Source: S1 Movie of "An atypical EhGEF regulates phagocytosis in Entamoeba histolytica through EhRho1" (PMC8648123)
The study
The authors examine EhGEF, a protein of the parasite Entamoeba histolytica that was pulled down with the small GTPase EhRho1. It has a PH domain, a type of domain known to bind membrane phosphoinositides. They test what it does in the amoeba, using biochemistry, altered expression, fixed-cell staining and live imaging.

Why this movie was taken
It is the live-imaging part of the localisation work, using human red blood cells as prey. Living trophozoites express EhGEF with GFP at its N-terminus (green). Human red blood cells are labelled red; the caption says CFSE, the main text says a red CellTracker dye (CMTPX). Single merged panel, fluorescence only. The printed clock runs from 0 to 24 s over 9 frames, about 3 s apart. The white scale bar is unlabelled here; it is probably 10 µm, as given for the matching figure. Imaging was probably on a Zeiss LSM780 with a 63x oil objective at 35 °C.

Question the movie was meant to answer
Where is GFP-EhGEF in a living trophozoite as it interacts with red blood cells, and does its distribution change over time?

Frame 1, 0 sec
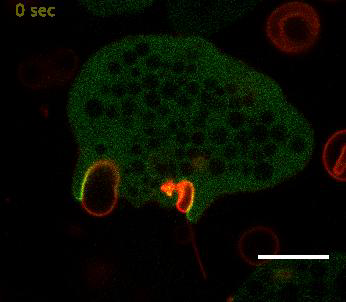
The trophozoite is caught feeding on two human red blood cells at once, with GFP-EhGEF concentrated where its membrane grips them. Entamoeba engulfs red cells after surface receptors, including the Gal/GalNAc lectin, bind the prey; local signalling then drives actin to push a cup around it and close it into a phagosome. It can also nibble pieces from living cells (trogocytosis). GEFs switch on Rho-family GTPases by exchanging GDP for GTP, so EhGEF could link membrane lipids, through its PH domain, to EhRho1 and actin. The movie can test where EhGEF goes, but not whether it activates anything.

Most GFP-EhGEF is spread through the cytosol, excluded from the many dark vacuoles. One prey cell is about half to two-thirds enclosed, its far end still bare. EhGEF lines the outer arm of that cup and is strongest toward the advancing tip, while the opposite arm and base show less, so recruitment is already asymmetric. The second prey is squeezed into a narrow, bent shape with a lobe inside the amoeba, and a thin labelled strand beyond the cup is probably its stretched membrane. EhGEF marks the side and tip of the arm holding it. That prey could be undergoing nibbling or constricted whole-cell uptake.

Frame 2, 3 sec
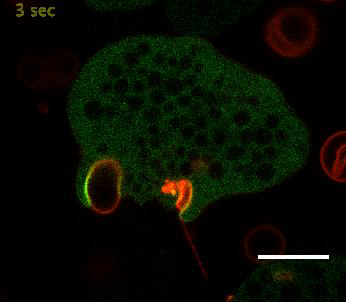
Both cups tighten on their prey. At the larger red cell, the outer arm slides roughly 1 µm further along the prey (if the bar is 10 µm) and its tip begins to curve under the bare end, so less prey is left exposed. GFP-EhGEF moves with this arm, now as a brighter, thicker band along the contact. A weaker EhGEF signal has also become clearer on the opposite arm, so recruitment is spreading, though still lopsided. Such fast loading probably reflects capture from the cytosolic pool, perhaps by phosphoinositides binding the PH domain, although a shift in focus could add to the brightening.

The second prey is squeezed harder: its interior narrows and its outer end tapers to a point that now runs into the thin strand. This supports the strand being pulled-out prey membrane. The EhGEF-lined arm leans over this neck, as expected if actomyosin is constricting it, but actin is not labelled. Whether the neck will be cut remains open.

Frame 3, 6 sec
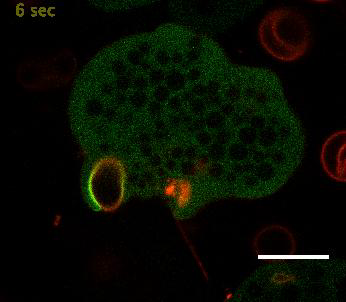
The amoeba keeps closing its cup around the larger red cell, while what happens at the second prey's neck becomes hidden. At the larger red cell, the outer arm advances about another 1 µm and curls under the far end, and GFP-EhGEF extends to its tip. The opposite arm carries a clearer but still weaker EhGEF line, leaving mainly the prey's far end bare. EhGEF therefore keeps pace with the advancing arm, consistent with local lipid signalling sustaining cup growth.

At the second prey, a cytoplasmic lobe now covers the neck, separating the engulfed material from the strand outside. The neck may have been severed or pulled out of the focal plane; the prey's blurring favours at least some focal change. The sharp EhGEF line there has faded, through release or defocus.

Elsewhere the trophozoite pushes out smooth, vacuole-poor bulges, probably pseudopods or blebs, without an EhGEF-rich edge. Protrusion alone therefore seems insufficient for strong recruitment. Prey contact may supply the missing signal, but cup shape or membrane lipids could too: in a companion movie of the study, another trophozoite lines a concave, apparently empty cup with EhGEF.

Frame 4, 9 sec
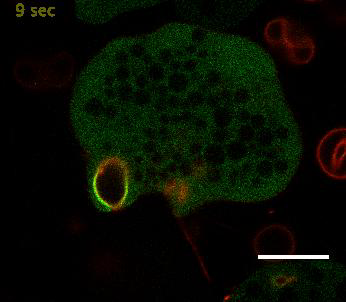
The cup around the larger red cell is now closing from both sides. The outer arm has slid further beneath the prey, and cytoplasm on the opposite side has advanced along it, leaving only a small bare patch where the tips approach. The prey's exposed end narrows to a blunt point, as if the converging arms are squeezing it.

GFP-EhGEF has risen sharply on the far half of the lagging arm, so the early asymmetry is evening out. The cup base has little EhGEF, and the part of the outer arm nearest the base is already dimming to mostly prey label. Enrichment thus follows the advancing, closing part of the cup rather than all prey contact. Local phosphoinositides probably set this pattern, but they are not labelled. In other work on this amoeba, PI3P marks the cup's bottom (PMC7409237), so EhGEF's distribution does not match that lipid.

The second prey's engulfed material is dimmer and blurred, probably leaving focus, with no sharp EhGEF line; the strand still reaches the lobe's tip, so severing remains unproven. The vacuole-poor bulge broadens by up to about 4 µm, again without an EhGEF-rich edge.

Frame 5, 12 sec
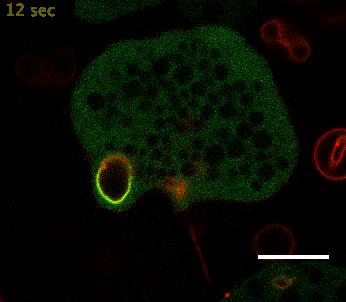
The trophozoite has closed its cup around the larger red cell, at least in this optical plane. The two arms have met across the last bare patch, and a layer of cytoplasm roughly 1–1.5 µm thick now lies beyond the prey's far end. That end is still tapered and has moved slightly inward; the prey's outline is about a quarter smaller in area than at the start, either from squeezing by the cup or from a shift of plane. Whether the phagosome has sealed and separated from the surface cannot be told from one plane.

GFP-EhGEF now runs continuously along both flanks and across the closure site, while the base, the oldest part of the cup, still shows mostly prey label. EhGEF therefore remains on newly formed phagosome membrane as the arms meet, perhaps held by phosphoinositides that persist there.

At the second prey, the lobe has shortened and the strand's near end has swung sideways by about 1 µm with it, while the strand's far end stays put. A faint link to the lobe can still be traced, so the prey is probably still tethered, although the engulfed material is blurred and a break out of focus is possible.

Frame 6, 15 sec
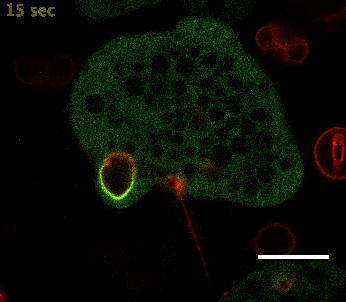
The trophozoite still holds the second prey by a continuous tether: the lobe over its neck has drawn back, and the strand runs straight into a compact wedge of prey material at the amoeba's surface. The exposed strand is now about 13 µm long, roughly 3 µm more than before, with its far end unmoved, so it is probably prey membrane anchored at that end and held under tension. The wedge is sharper now yet carries no EhGEF line, so its loss there looks more like release than defocus, perhaps because this uptake has stalled.

The larger red cell stays enclosed and shifts inward by about 0.7–0.8 µm, largely together with the nearby cell margin, so this does not prove a freed phagosome. GFP-EhGEF rises slightly further at the closure site, but on the outer flank, which loaded first, it has begun to fall while the prey label holds steady. EhGEF thus outlasts visible closure by at least 3 s where the arms met, perhaps while sealing finishes, but is already starting to leave older membrane.

Away from the cups, vacuole-poor protrusions push out, again without an EhGEF-rich edge.

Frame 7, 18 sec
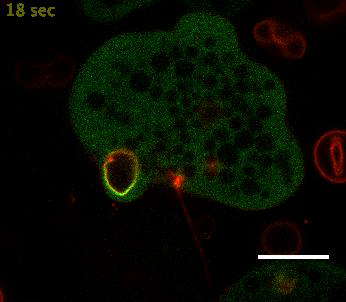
The amoeba is now losing GFP-EhGEF from the whole of the newly enclosed phagosome. The EhGEF band thins and dims along both flanks, most clearly on the side facing the second prey, and the closure site, the last part to form, has also begun to fall but stays brightest. Neither cytosolic EhGEF nor the prey label around the rim dims, so bleaching or simple defocus is unlikely to explain the loss. The outer flank fell first, then the inner flank, then the closure site, roughly the order in which they loaded. That would fit phosphoinositides being converted or removed as each stretch of membrane ages; in this amoeba the lipid phosphatase EhPTEN1 likewise gathers at the cup tip and leaves soon after closure (PMC9122207). Neither lipid nor EhRho1 activity is labelled here. The phagosome moves about 0.6–0.7 µm inward, again with the cell margin, so separation remains unproven.

The second prey's wedge condenses into a compact spot still joined to the strand. The strand bows slightly yet is no shorter, so a loss of tension is not clear. No EhGEF line returns, so this uptake still looks stalled.

Far from the prey, the vacuole-poor protrusion rounds up into a distinct, bleb-like lobe without an EhGEF-rich edge.

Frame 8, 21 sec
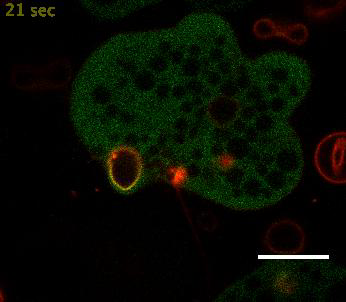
The new phagosome keeps losing GFP-EhGEF, now strongly even at the closure site, the last part to form. Its EhGEF rim is thinner, dimmer and more even, while the prey label still outlines the whole cell at nearly the same strength and the cytosolic EhGEF changes little. That favours release, probably as the lipid or protein binding sites disappear, though sharper structures elsewhere show that the optical plane has shifted. The phagosome moves almost 1 µm inward, but the amoeba's margin retracts with it, so separation remains unproven.

Deeper inside, a vacuole with a faint prey-label rim, only a haze before, sharpens into view, probably an older phagosome, and a compact body of prey material sharpens nearby. Neither has a bright EhGEF rim, consistent with EhGEF serving an early, transient step.

The second prey's material gathers into a larger spot without an EhGEF line; the strand fades but still points to it.

Away from the prey, a broad lobe advances about 4 µm and vacuoles enter it. Its edge lacks EhGEF enrichment, further separating recruitment from general protrusion.

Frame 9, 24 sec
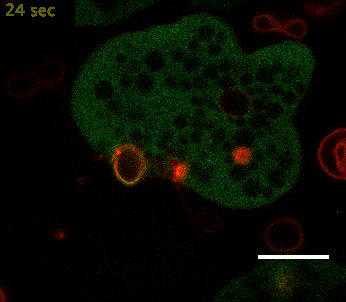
The new phagosome loses most of its remaining EhGEF enrichment within about 12 s of visible cup closure. Its rim, including the closure site, now shows mainly prey label with a weaker EhGEF share, while EhGEF elsewhere in the cytosol stays similar. That favours release, probably as phosphoinositides or other binding sites turn over, although the thin cytoplasm around the phagosome has also dimmed, so a focal change may contribute. The phagosome looks smaller and rounder and sits about 0.8 µm further inward, but its separation from the surface is still not shown.

The older vacuole and a compact body of prey material shift about 2 µm toward the advancing lobes, consistent with cytoplasmic flow. Neither has a bright EhGEF rim. The second prey's spot stays at the surface without an EhGEF line, and its strand is now barely visible, so its fate remains open.

Overall, EhGEF gathers on growing and closing cups, then leaves: a transient, local role, though its exchange activity was not measured here.

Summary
The trophozoite engulfs one human red cell while gripping a second, and GFP-EhGEF joins and leaves the prey-facing membrane within seconds. In amoeboid phagocytes generally, receptor binding and local lipid signalling drive actin to extend and close a cup. A Rho-family GEF with a PH domain could link these steps, but lipids, EhRho1 activity and actin are not labelled here.

At 0 s EhGEF lines one arm of a half-to-two-thirds closed cup. That arm advances about 1 µm every 3 s; by 6 s EhGEF reaches its curling tip, and at 9 s it rises on the lagging arm. At 12 s the arms meet in this plane and EhGEF is continuous around the flanks and closure site, with little at the base. Loss starts on the first-loaded outer flank at 15 s, involves both flanks and the closure site from 18 s, and by 24 s the rim shows mainly prey label.

The second prey loses its sharp EhGEF line by 6 s, yet remains tethered to a strand, anchored at its far end, that is still traceable at 21 s. Meanwhile the amoeba extends lobes elsewhere without edge enrichment.

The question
EhGEF is mostly cytosolic, but concentrates on the membrane around prey, especially the advancing and closing parts of the cup. Its distribution does change: asymmetric at 0–6 s, spreading to both arms by 9–12 s, strongest around the closure site at 15–18 s, and much reduced at 21–24 s. The movie answers clearly that EhGEF is recruited to the cup and redistributes. It supports release after closure: most of the enrichment above cytosol disappears between 12 and 24 s while the prey label on the same rim stays nearly constant. The study's companion movie of killed CHO prey shows a similar loss within about 6 s of closure. The plane does shift late, only one complete engulfment is seen here, and a neighbouring trophozoite keeps a small prey-labelled body of unknown age with modest EhGEF enrichment. The movie cannot show sealing, what recruits EhGEF, or whether EhGEF activates EhRho1.

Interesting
First, EhGEF loads one cup arm before the other, stays low at the base, and leaves in roughly the order it loaded. This could reflect a wave of lipid production and removal, or uneven prey contact. In this amoeba PI3P marks the cup bottom (PMC7409237), whereas EhPTEN1, which acts on PI(3,4,5)P3, gathers at the cup tip and leaves soon after closure (PMC9122207), closer to EhGEF's pattern. I am fairly confident of the pattern in this cell, not its cause. Fast volumetric imaging with a phosphoinositide sensor, and a PH-domain mutant, would test it.

Second, vacuole-poor lobes advance without EhGEF-rich edges, and vacuoles later enter one (21 s). General protrusion is therefore not enough, but prey may not be essential: in the companion movie a trophozoite lines an apparently empty concave cup with EhGEF. Cup formation itself, including fluid uptake, may be the cue. PI(3,4,5)P3 is also reported on extended pseudopodia (PMC6563779), so that lipid alone may not suffice. I am moderately confident, since weak enrichment, or prey out of the plane, could be missed. Co-imaging EhGEF with a membrane marker and actin, with and without prey, would test it.

Third, the second prey loses its EhGEF line while still tethered, and its material gathers into a spot. EhGEF loss might accompany stalled uptake, or this could be nibbling. Confidence is low because focus changes. Longer three-dimensional imaging of many events, and acute inhibition of EhGEF or actin, would show whether loss precedes stalling.

